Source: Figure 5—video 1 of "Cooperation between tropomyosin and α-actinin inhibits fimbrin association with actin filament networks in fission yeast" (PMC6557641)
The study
The authors ask how actin-binding proteins sort to different actin networks in fission yeast, using live cells and purified proteins. Fimbrin Fim1 is found mainly at endocytic actin patches; α-actinin Ain1 and tropomyosin Cdc8 are found at the contractile ring. Fim1 and Ain1 crosslink actin filaments into bundles; Cdc8 binds along filament sides.

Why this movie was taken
To compare Cdc8 on actin in the presence of different crosslinkers. There are no cells: purified proteins are filmed by two-color TIRF microscopy as actin assembles. Actin is 1.5 µM (15% Alexa 488-labeled, green); Cdc8 is 2.5 µM (TMR- or Cy5-labeled, magenta). Columns: actin, Cdc8, merge. Rows, each with 500 nM unlabeled crosslinker: top, wild-type Ain1; middle, Ain1(R216E), a mutant that is less dynamic on bundles; bottom, Fim1. The clock is in seconds, 0 to 190; the Methods give 5 s intervals. Scale bar (vertical, lower left) 5 µm.

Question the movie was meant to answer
How does the Cdc8 signal on single filaments and on bundles behave over time with each crosslinker?

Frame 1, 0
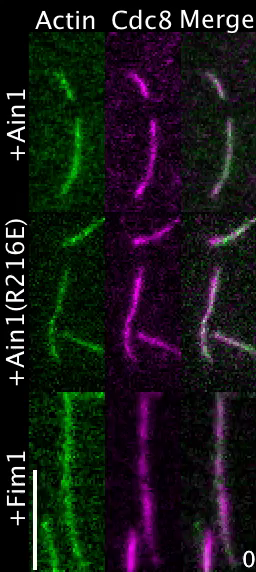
Purified actin is polymerizing into filaments, which elongate mainly at their barbed ends, while two kinds of side-binding protein compete or cooperate for them. Cdc8 is a coiled-coil dimer that joins end to end into cables along the filament, so each bound molecule helps recruit the next. The crosslinkers each carry two actin-binding regions and can join neighbouring filaments into bundles: Fim1 is compact and packs them tightly, whereas Ain1 is a longer dimer that normally exchanges quickly, and R216E slows that exchange. Because the crosslinkers are unlabelled, their action must be inferred from filaments meeting and aligning and from what Cdc8 does there. The test is whether Cdc8 stays on when filaments become bundled.

At clock 0, Cdc8 already decorates most filament length in all three reactions, so none of the crosslinkers has kept it off. With either Ain1, the few-micrometre filaments are mostly separate and carry Cdc8 nearly end to end. With Fim1, Cdc8 is patchier along the long filament, and the shorter neighbour has strong Cdc8 but an actin tip that lacks it. That bare tip could be new growth not yet coated, or actin held by Fim1; one frame cannot decide. Clear bundling is not yet evident.

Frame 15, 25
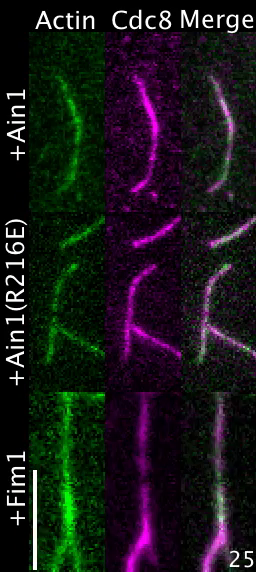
Fim1 has begun to bundle: the two filaments touch briefly at 5 s, separate by 10 s, then stay joined from 15 s. The joined stretch then lengthens to about 2 to 3 µm, with roughly doubled-looking actin, as expected if Fim1 crosslinks zip the neighbours together while the shorter filament grows along its partner. Cdc8 does not rise in step there. It remains weak over much of the overlap but strong at the fork and on the shorter filament's unbundled arm. Fim1 may be displacing Cdc8 or blocking its loading, although the shorter filament brought a Cdc8-poor tip into the bundle, so slow coating of new actin is still possible.

With wild-type Ain1, the gap between the two filaments closes by about 10 s, through growth and either end-to-end joining or a short overlap, and Cdc8 spans the junction. With R216E, a side filament reaches its neighbour but has not visibly zipped along it, and both keep their Cdc8.

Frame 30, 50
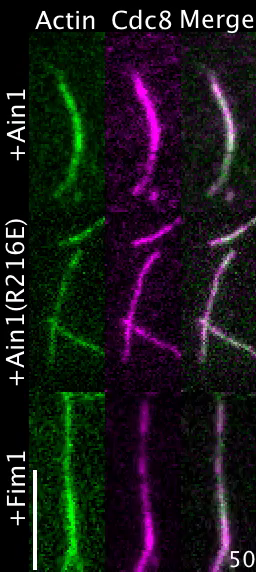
Fim1 keeps zipping the pair together on the fork side: by 35 s the fork has closed toward the bottom of the field, so actin that was on separate arms is now bundled. At the other end the bundle stops advancing from about 30 s, so the shorter filament's tip seems to have paused. The Cdc8 brought in on the arms is not lost at once and remains strong at the former fork through 50 s. In part of the older bundled stretch, Cdc8 is now about a third weaker than at 0 s although the actin has about doubled. Slow coating of new actin cannot lower a signal that was already there, so Fim1 is probably removing Cdc8. Tropomyosin cables may resist displacement until Fim1 opens gaps whose free ends can unbind.

With R216E, the upper filament bends and elongates with Cdc8 close to its tip. The side filament now pokes just past its neighbour, still crossing rather than aligning.

With wild-type Ain1, a stretch of roughly doubled actin spreads outward from the junction in both directions, reaching about 3.5 µm by 50 s. The simplest reading is that two filaments grow past each other with opposite polarity and Ain1 joins them; α-actinin is known to crosslink antiparallel filaments (PMC8478941). Cdc8 rises together with the actin, so this likely bundle retains it.

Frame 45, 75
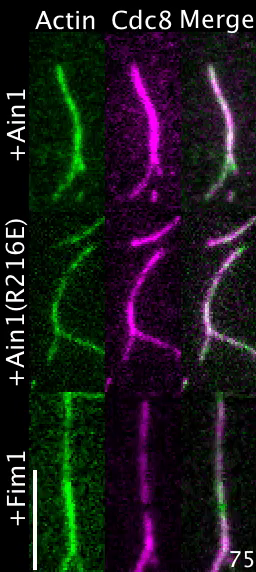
With R216E, the side filament changes from crossing its neighbour to bundling with it. By 55 s its tip has turned to run alongside, and by 75 s the shared stretch has lengthened to roughly 2 µm, bending the neighbour. Cdc8 brightens and lengthens there in step, as expected if both filaments keep their cables when crosslinked. The neighbour's upper growing tip is briefly Cdc8-poor at 75 s, so coating may lag growth slightly.

With wild-type Ain1, a short actin tip splays from the lower end of the bright stretch from about 60 s, supporting the inferred two-filament overlap. The tip carries little Cdc8, probably because it is new, whereas the bundle behind it stays strongly coated. The overlap's other end reaches the upper filament's end by about 65 s, where a small tip also splays, as expected for two filaments growing in opposite directions.

With Fim1, Cdc8 breaks into segments around 60-65 s, and by 75 s a clear gap has opened within the bright bundled actin, in the stretch that joined first. The filaments persist, so Cdc8 has left them there, about 45 s after bundling. Strong Cdc8 survives nearer the fork. In earlier work with labelled Fim1, cables were likewise stripped from bundles starting at a few sites (PMC5404920). The bundle's far end begins to advance again at about 75 s.

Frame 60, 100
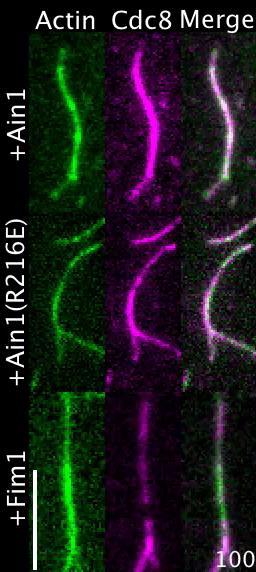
With Fim1, Cdc8 is being cleared across more of the bundle. The brighter, two-filament actin stretch has extended upward, probably as the shorter filament grows along its partner. Cdc8 on that stretch dims and breaks into faint pieces, while the earlier gap persists and widens slightly. Cdc8 stays stronger on the dimmer actin above and near the fork, so uniform bleaching cannot explain this pattern. Fim1 probably removes cables piecemeal, with exposed ends easing further release.

With wild-type Ain1, the splayed tip folds against its neighbour by about 90 s, leaving a blunt bundle end from which the other filament's arm diverges. Cdc8 now reaches nearly to that end, supporting the view that the tip was bare because it was new. The upper tip also grows about 0.8 µm and becomes coated.

With R216E, the bundle lengthens along the curved filament and strong Cdc8 extends with it. Crosslinking alone therefore does not expel Cdc8; the effect is specific to Fim1 here.

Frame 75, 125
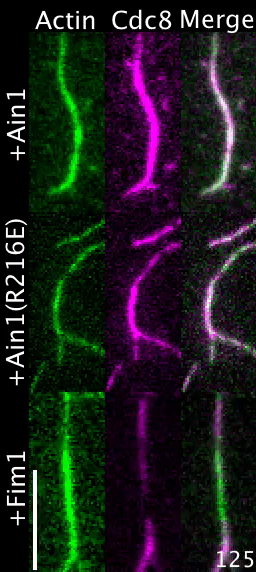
With Fim1, Cdc8 clearance spreads along the bundle on both sides of the gap. At 100 s a dim Cdc8 segment lay just above the gap; it thins through 110-120 s and is almost gone by 125 s, while the crosslinked actin beneath stays bright. On the fork-facing side the gap's edge retreats only about 0.2 µm, but Cdc8 over the next micrometre weakens by roughly a third, mostly around 110 s. Such a fairly abrupt, partial drop would fit one filament's cable leaving while another remains, though that is a guess. Already fragmented cables, with fewer end-to-end contacts, probably release most easily, and Fim1 may block reloading. Cdc8 persists on the dimmer actin beyond the bundle.

With wild-type Ain1, the bundle end now extends along the diverging arm: the blunt end becomes a smooth bend and actin brightens along the arm from about 115 s, with Cdc8 strong throughout, probably because the overlapping filament keeps growing along its partner. A small Cdc8-bearing piece, probably a short filament, comes against the bend at 115-120 s and remains as a spur.

With R216E, the bundle keeps its strong Cdc8, and a separate filament lengthens into view already coated, so free Cdc8 remains available.

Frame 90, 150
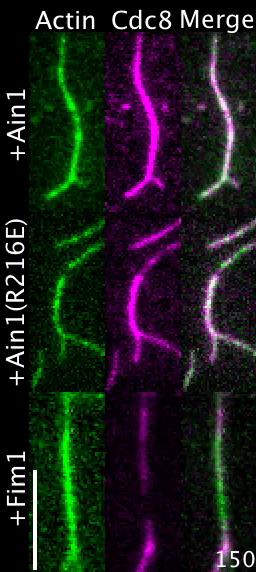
With Fim1, the bundle keeps growing and Cdc8 keeps weakening along it. The bright, two-filament actin now reaches roughly 1 µm further from the fork, and Cdc8 on recently bundled parts has dimmed, with a break appearing by about 145 s. That fits each new stretch losing its cable after Fim1 crosslinks it. Bleaching can explain little of this, because Cdc8 on the single actin still ahead of the bundle has kept most of its brightness since 0 s. Clearance is incomplete: a faint cable remains between the widened gap and the bundle's growing end. On the fork side, the bundled stretch next to the gap has lost about half its earlier Cdc8 or more, and strong Cdc8 is now confined close to the fork.

With wild-type Ain1, the lower arm straightens and brightens nearly to its end, with strong Cdc8, as the overlap reaches the end of the partner filament. The short filament at the bend swings and seems to detach at 130 and 145 s, so it is probably held by few, rapidly exchanging crosslinks.

With R216E, the bundle has lengthened to about 3.5 µm, and strong Cdc8 has extended with it.

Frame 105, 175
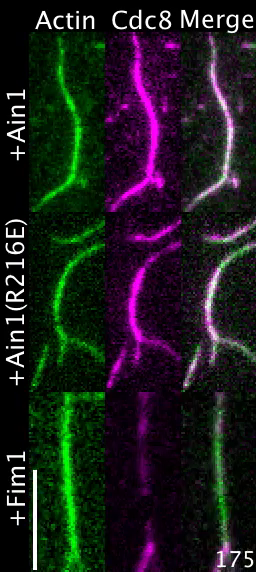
With Fim1, bundling reaches the far end of the visible filament by about 165-175 s, and Cdc8 that had stayed steady there on single actin begins to fall. This timing ties the loss to crosslinking rather than to bleaching, which should not wait for the second filament to arrive. On the older bundle the faint cable beyond the gap breaks into weaker pieces, leaving a small isolated spot at the gap's edge by 175 s, without the crosslinked actin dimming. On the other side of the gap, Cdc8 keeps thinning toward the fork and stays strong only right beside it. This patchy loss fits release of short cable remnants that Fim1 keeps from being replaced.

With wild-type Ain1, the lower arm grows by roughly 0.8 µm, of the order expected for a free barbed end in 1.5 µM actin, and Cdc8 follows to the tip. The new part is dimmer in actin, as expected if one filament has outgrown its partner's end. The short filament is clearly apart from the bend at 155-160 s, then returns and stays against it from 165 s, consistent with weak, reversible capture.

With R216E, the bundle keeps strong Cdc8 while the free end of the separate upper filament bends, and the lower separate filament lengthens fully coated.

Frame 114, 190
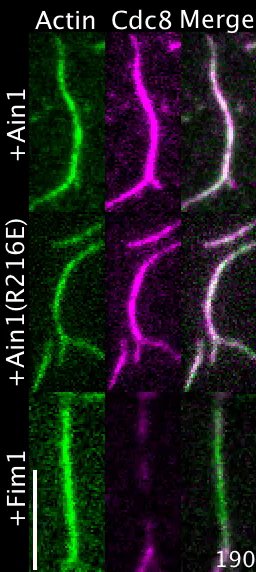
With Fim1, Cdc8 on the bundle is reduced to remnants while the crosslinked actin stays bright. The small spot at the gap's edge is gone by 180 s, and the faint cable beyond it separates into two weak patches by 185-190 s. Short cables have few end-to-end contacts, so each piece probably releases easily, with Fim1 occupying the freed actin. Cdc8 on the far stretch, bundled only recently, has dropped by about 40%, and Cdc8 beside the fork also dims but persists, so displacement is still incomplete. Since nearly all the visible actin is now bundled, this broader dimming is probably displacement too, with bleaching at most a small part.

With wild-type Ain1, the bundle and its arm keep strong Cdc8. The short filament straightens out from the bend by 185 s, apparently held at one end, as a few crosslinks would allow.

With R216E, the bundle also stays coated. The upper filament's bent end straightens, while the lower separate filament extends toward the branch carrying Cdc8.

Over the movie, Cdc8 stays on bundles made by either Ain1 but is progressively lost from those made by Fim1, so bundling alone does not explain the loss.

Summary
Cdc8 coats actin as end-to-end cables, while unlabelled crosslinkers join filaments into bundles; whether both can stay depends on the crosslinker. At 0 s Cdc8 coats most filament length in all three reactions. With wild-type Ain1, the filaments link up by about 10 s, and from about 20 s a two-filament overlap grows outward in both directions, so they are probably antiparallel. Cdc8 rises with the overlap and follows both growing ends to 190 s. With R216E, a side filament crosses its neighbour by 50 s and aligns with it from about 55 s, growing in the same direction. Their bundle lengthens and stays strongly coated. With Fim1, the pair stays joined from 15 s. A Cdc8 gap opens at 60-65 s in the oldest bundled stretch, and loss spreads both ways to leave remnants by 190 s, while bundled actin stays bright. The bundle's far end pauses from about 30 to 70 s, then advances to cover nearly all the visible filament by about 175 s. Fim1 probably removes cables piecemeal and blocks reloading.

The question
The movie answers this well for the filaments shown. Cdc8 remains strong on wild-type Ain1 and R216E bundles (100, 150 and 190 s). On the Fim1 bundle it fragments at 60-75 s, clears further by 100 and 150 s, and is nearly gone from the middle by 190 s. On single filaments Cdc8 persists in all three reactions. With Fim1 it keeps most of its brightness on single actin until the bundle reaches that place; over the next minute it falls by about a third on average while actin doubles. Bleaching therefore explains little of the loss. Earlier work with labelled Fim1 also found Cdc8 removed preferentially from bundles (PMC5404920). Each condition shows one field, crosslinkers are invisible, bright Cdc8 on the wild-type Ain1 bundle is near the display limit, and there is no crosslinker-free control.

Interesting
1. With Fim1, loss lags bundling. The first gap appears about 45 s after that stretch joined, and on the fork-facing side Cdc8 drops partway, rather abruptly, at about 110 s. Cables may hold until Fim1 breaks them, and the filaments in a bundle may lose theirs separately. The lag is clear here; its cause is a guess. Labelled Fim1 on filaments of marked polarity would test it.

2. Some growing tips are briefly bare of Cdc8 (Fim1, 0-10 s; wild-type Ain1, 60-75 s; perhaps R216E, 75 s). Starting or extending a cable may lag elongation, giving Fim1 a window to bind first. I am only moderately sure, since dim tips are hard to score and most R216E growth shows no clear lag. Varying Cdc8 concentration and measuring the lag would test it.

3. The R216E bundle becomes strongly curved between 50 and 100 s as the side filament aligns. Slowly exchanging crosslinks may hold filaments bent, whereas wild-type Ain1 captures a short filament only reversibly. Confidence is low: growth or surface attachment could also bend it. Repeating many encounters, with varied crosslinker concentration and surface tethering, would test it.

